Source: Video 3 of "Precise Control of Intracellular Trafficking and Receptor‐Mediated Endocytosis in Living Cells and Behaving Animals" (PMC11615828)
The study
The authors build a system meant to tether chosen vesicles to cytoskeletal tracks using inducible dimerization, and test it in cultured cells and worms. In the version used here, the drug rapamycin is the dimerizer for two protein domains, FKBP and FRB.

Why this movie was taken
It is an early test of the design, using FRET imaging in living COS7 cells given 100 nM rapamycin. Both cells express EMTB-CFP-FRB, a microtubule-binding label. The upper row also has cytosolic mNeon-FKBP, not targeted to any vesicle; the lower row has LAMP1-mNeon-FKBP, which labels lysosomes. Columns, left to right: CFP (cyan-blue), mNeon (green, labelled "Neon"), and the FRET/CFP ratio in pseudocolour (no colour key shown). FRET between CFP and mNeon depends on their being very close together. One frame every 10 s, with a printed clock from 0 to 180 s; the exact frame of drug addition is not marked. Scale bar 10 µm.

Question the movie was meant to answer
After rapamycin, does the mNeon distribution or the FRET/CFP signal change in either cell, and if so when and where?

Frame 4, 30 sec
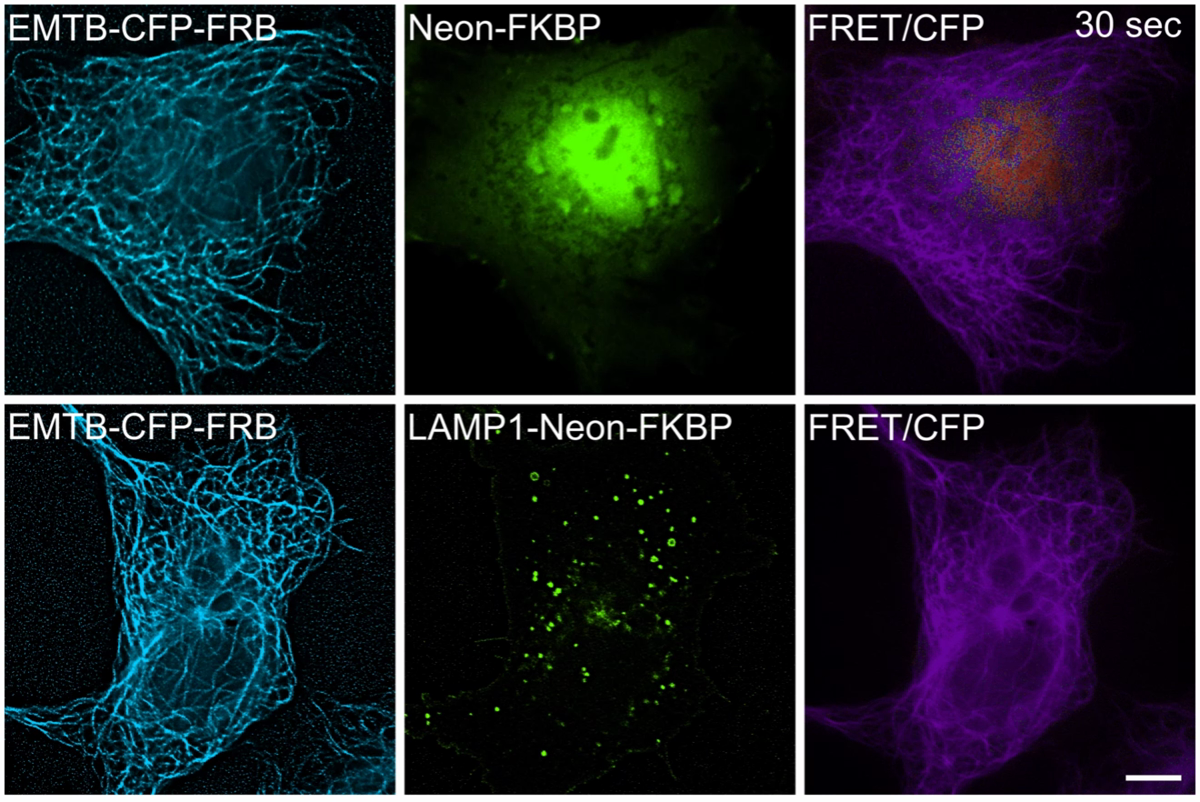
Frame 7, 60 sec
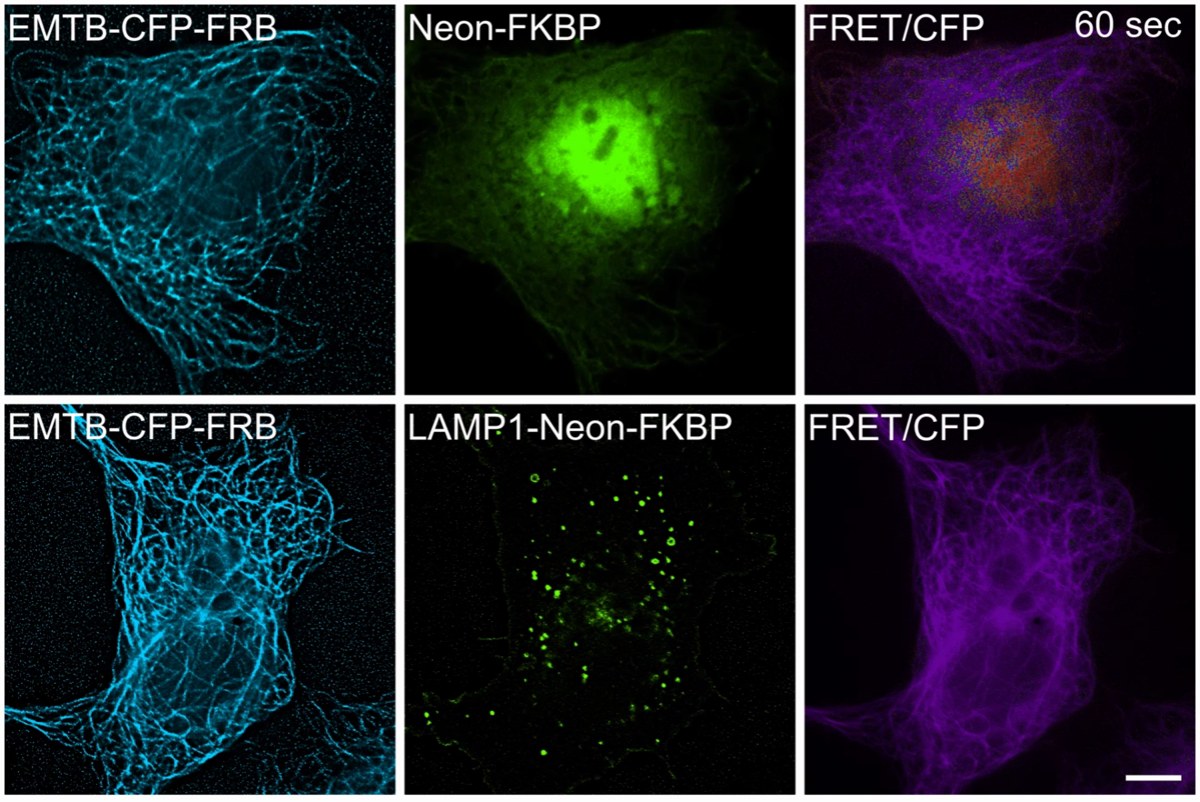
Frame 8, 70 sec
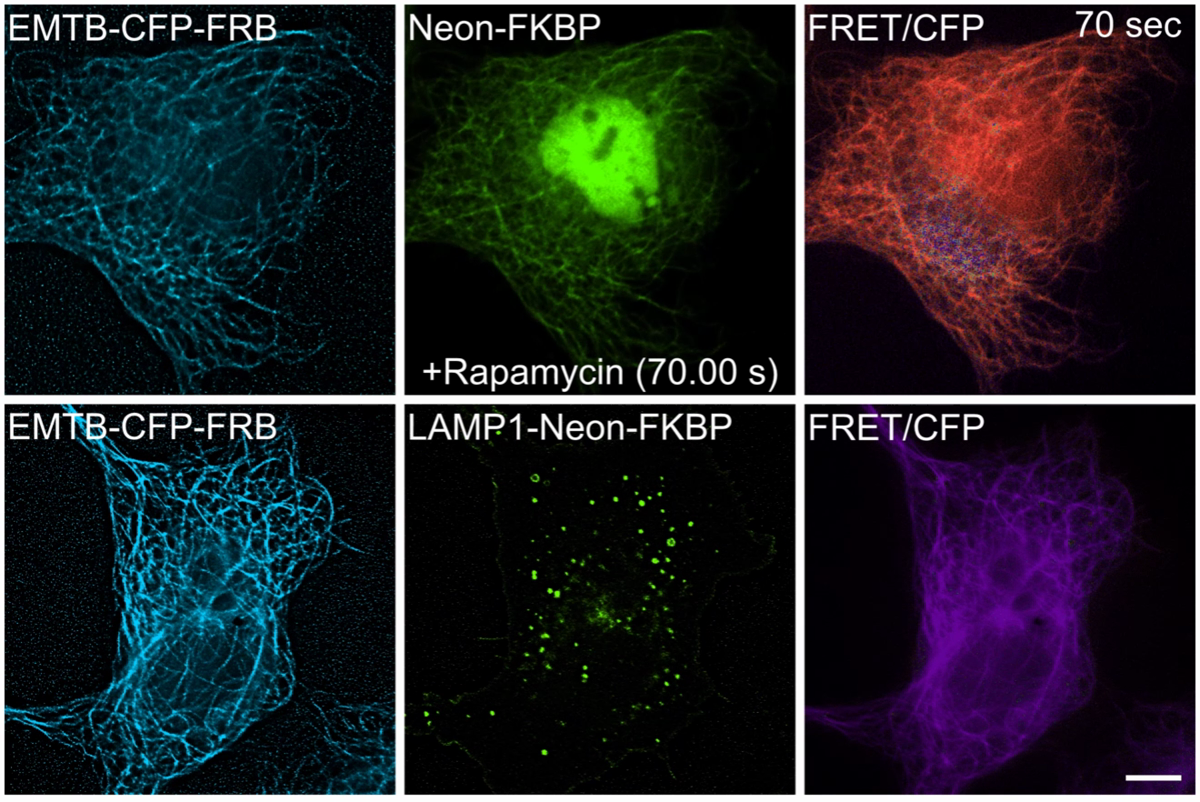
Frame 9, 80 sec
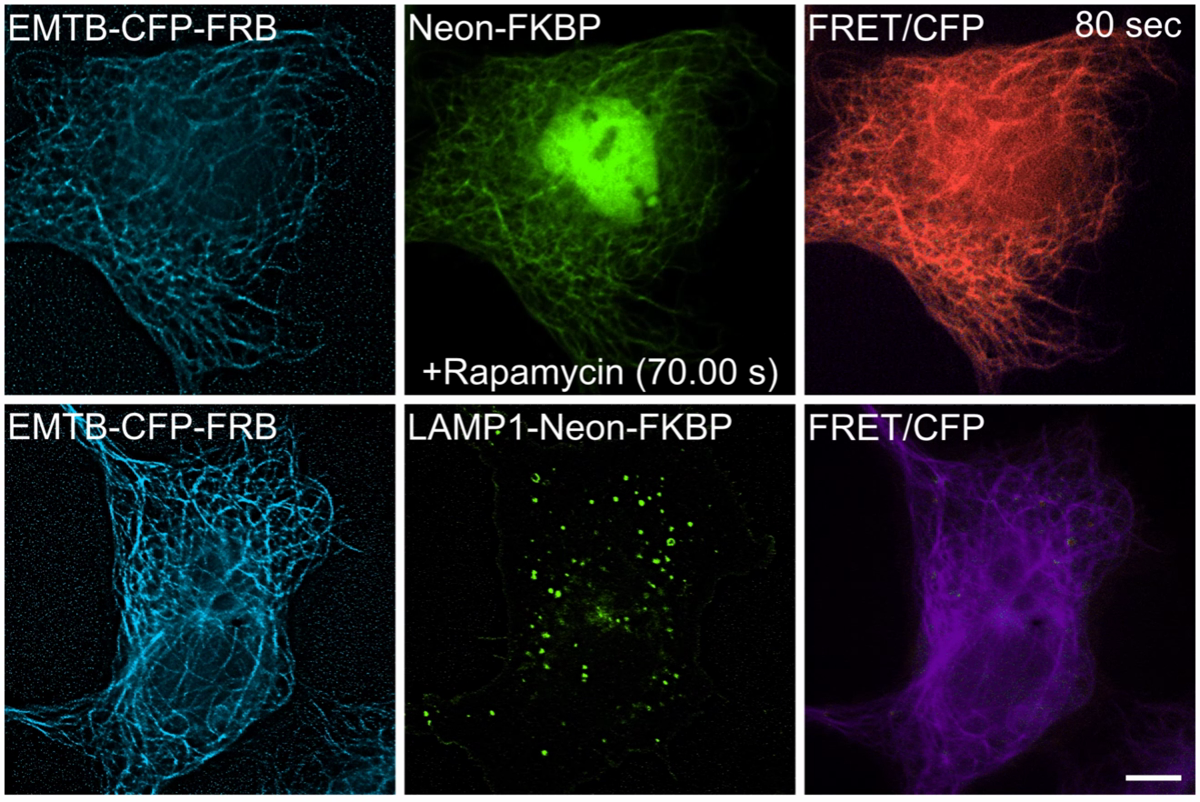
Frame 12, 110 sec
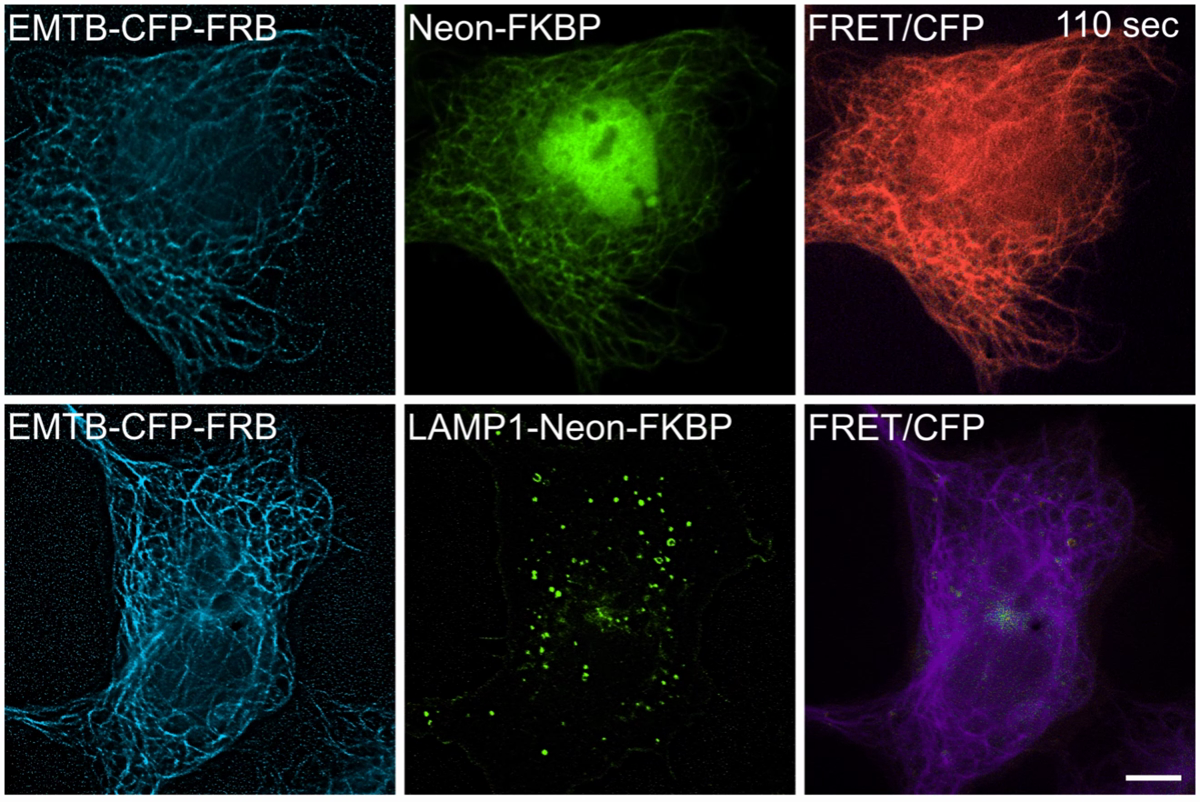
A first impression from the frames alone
Both cells respond at the periphery first and in the thick, dense centre last. Seen: in the upper cell, mNeon-FKBP traces filaments in the thin margins at 60 s, and at 70 s one patch of dense microtubules below the nucleus still has mixed low ratios, which are gone by 80 s. In the lower cell, scattered lysosomes gain FRET spots at 80 s, but the central cluster, where tracks and membranes are most concentrated, rises only at 90-110 s. Crowding alone would predict the centre to respond first. Inference: rapamycin entering across the plasma membrane may be used up by abundant FKBP, so thin regions with more membrane per volume could load before thick ones. Local excess of FRB per available FKBP, or out-of-focus CFP diluting the ratio in thick regions, could give the same order.

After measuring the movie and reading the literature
Sparse-edge capture comes first in one cell
In one of the two cells, drug-triggered capture of a protein on microtubules began about one frame earlier where microtubule label was sparse, mostly toward the edge, but the cause cannot be settled from one frame, and the same pattern claimed for the other cell is not general.

The first reader proposed one rule for both cells: thin edges respond first, the dense centre last, perhaps because rapamycin entering through the membrane is used up by FKBP. First, what counts against any rule: it holds clearly in 1 of 2 cells here and in 0 of 3 further cells measured, and the test that would separate the causes (faster frames, measured thickness, raw ratio) cannot be run on these files.

In the upper cell a small order is seen. At 60 s, one frame before the printed drug label, mNeon-FKBP already traces microtubules, with about none of the final capture beside the nucleus and about half far out. Most directions agree, so one-sided drug arrival is unlikely. By 70-80 s the difference is nearly gone. The low-ratio patch at 70 s lies at the slow edge of control regions in mNeon and CFP too, borderline and weaker with a tighter mask; its stark colour is exaggerated by a scale that is violet for its lower half.

The best predictor of early capture is how much EMTB-CFP-FRB a region holds. Its partial correlation is -0.63 across 109 tiles, and it stayed the largest in all eight analysis variants. That fits sparse sites filling sooner, which is inferred. But it is not the whole story: among sparse tiles, distance and thinness still predict earlier capture, and CFP loss at 70 s does not follow CFP density. Membrane-limited loading is therefore less likely, not excluded.

In the lower cell the central cluster colours 10-20 s after many lysosomes, but lysosomes farthest out are also slow, and 14 responding spots show no relation to distance. A floor in the colour scale plus the paper's 11.4 s half-time is sufficient to imitate the cluster delay, with parameters chosen by eye; spot half-times do not follow CFP, which counts against it. The lower cell's CFP fall is not a clean FRET clock, since a neighbour without visible mNeon shows it.

Elsewhere, the thick centre is not last in Video 31, and its ACE2 cell changes together at all edge distances. Rab5b capture in Video 4 is the same in three zones, at low resolution. A weak early mNeon rise in the farthest zone of Video 31 points the other way.

Figs S3 and S19 plot whole-cell means and end states only. Binding-limited fronts and surface-to-volume effects are known elsewhere. Low interest.

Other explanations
A. Rapamycin entry limited by membrane per volume and used up by FKBP, thin regions first (about 25%). For: crude correlations of capture at 60 s with distance 0.38 and mNeon -0.48; these persist in the sparse half of tiles; seen in most directions; Video 31 bulk mNeon change at 70 s is 0.41 in the farthest zone versus 0.15 in the thick zone, though not monotonic. Against: partials near zero with CFP included; Video 31 ratio at 80 s is 0.38 thick, 0.52, 0.50, 0.49, and 0.32 farthest, and ACE2 rises at all edge distances together; Video 4 Rab5b zones overlap. Membrane entry was not measured anywhere.
B. Slow exit of saturated nuclear mNeon-FKBP distorts the perinuclear zone (about 10%). For: nuclear mNeon falls 241 to 200, CFP loss there late, 0.44 at 70 s. Against: patch is 48-83 px outside the nucleus.
C. One-sided drug arrival (about 3%). Against: most sectors agree, x and y correlations weak.
D. Cluster is a different LAMP1 pool with fewer contacts (about 2%). Untested.

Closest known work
PMC11615828 (opened, source): same cells, whole-cell kinetics; no centre-edge timing. Nearest principle: PMC6319770 (opened, passages), binding slows drug penetration and gives an edge-to-centre front in nuclei over minutes; differs in drug (DNA binders), compartment and timescale. PMC5908195 (opened, passages), model where local surface-to-volume raises membrane-started signals in protrusions; no dimerizer. PMC3641059, PMC8834644, PMC3844522 (not opened, openings only): FKBP-FRB tools. Searches in checks showed no report of order within a cell. What would be left as new is only a one-frame order in one cell.

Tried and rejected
Missing tests that cannot be run: faster frames, raw ratio, thickness measurement, dose series, replicate cells. A broad patch mask (18,910 px) was discarded. Ratio-panel brightness changes with hue, so it was not used as FRET intensity. Lower-cell CFP loss was dropped as a FRET clock (unlabelled neighbour). Video 31 CFP-loss fractions in thick zones are unstable (near 2). Template metric beside the nucleus has false pre-drug values, so the regressions exclude that zone. My first statement that distance explains nothing was withdrawn after the split test in a check.

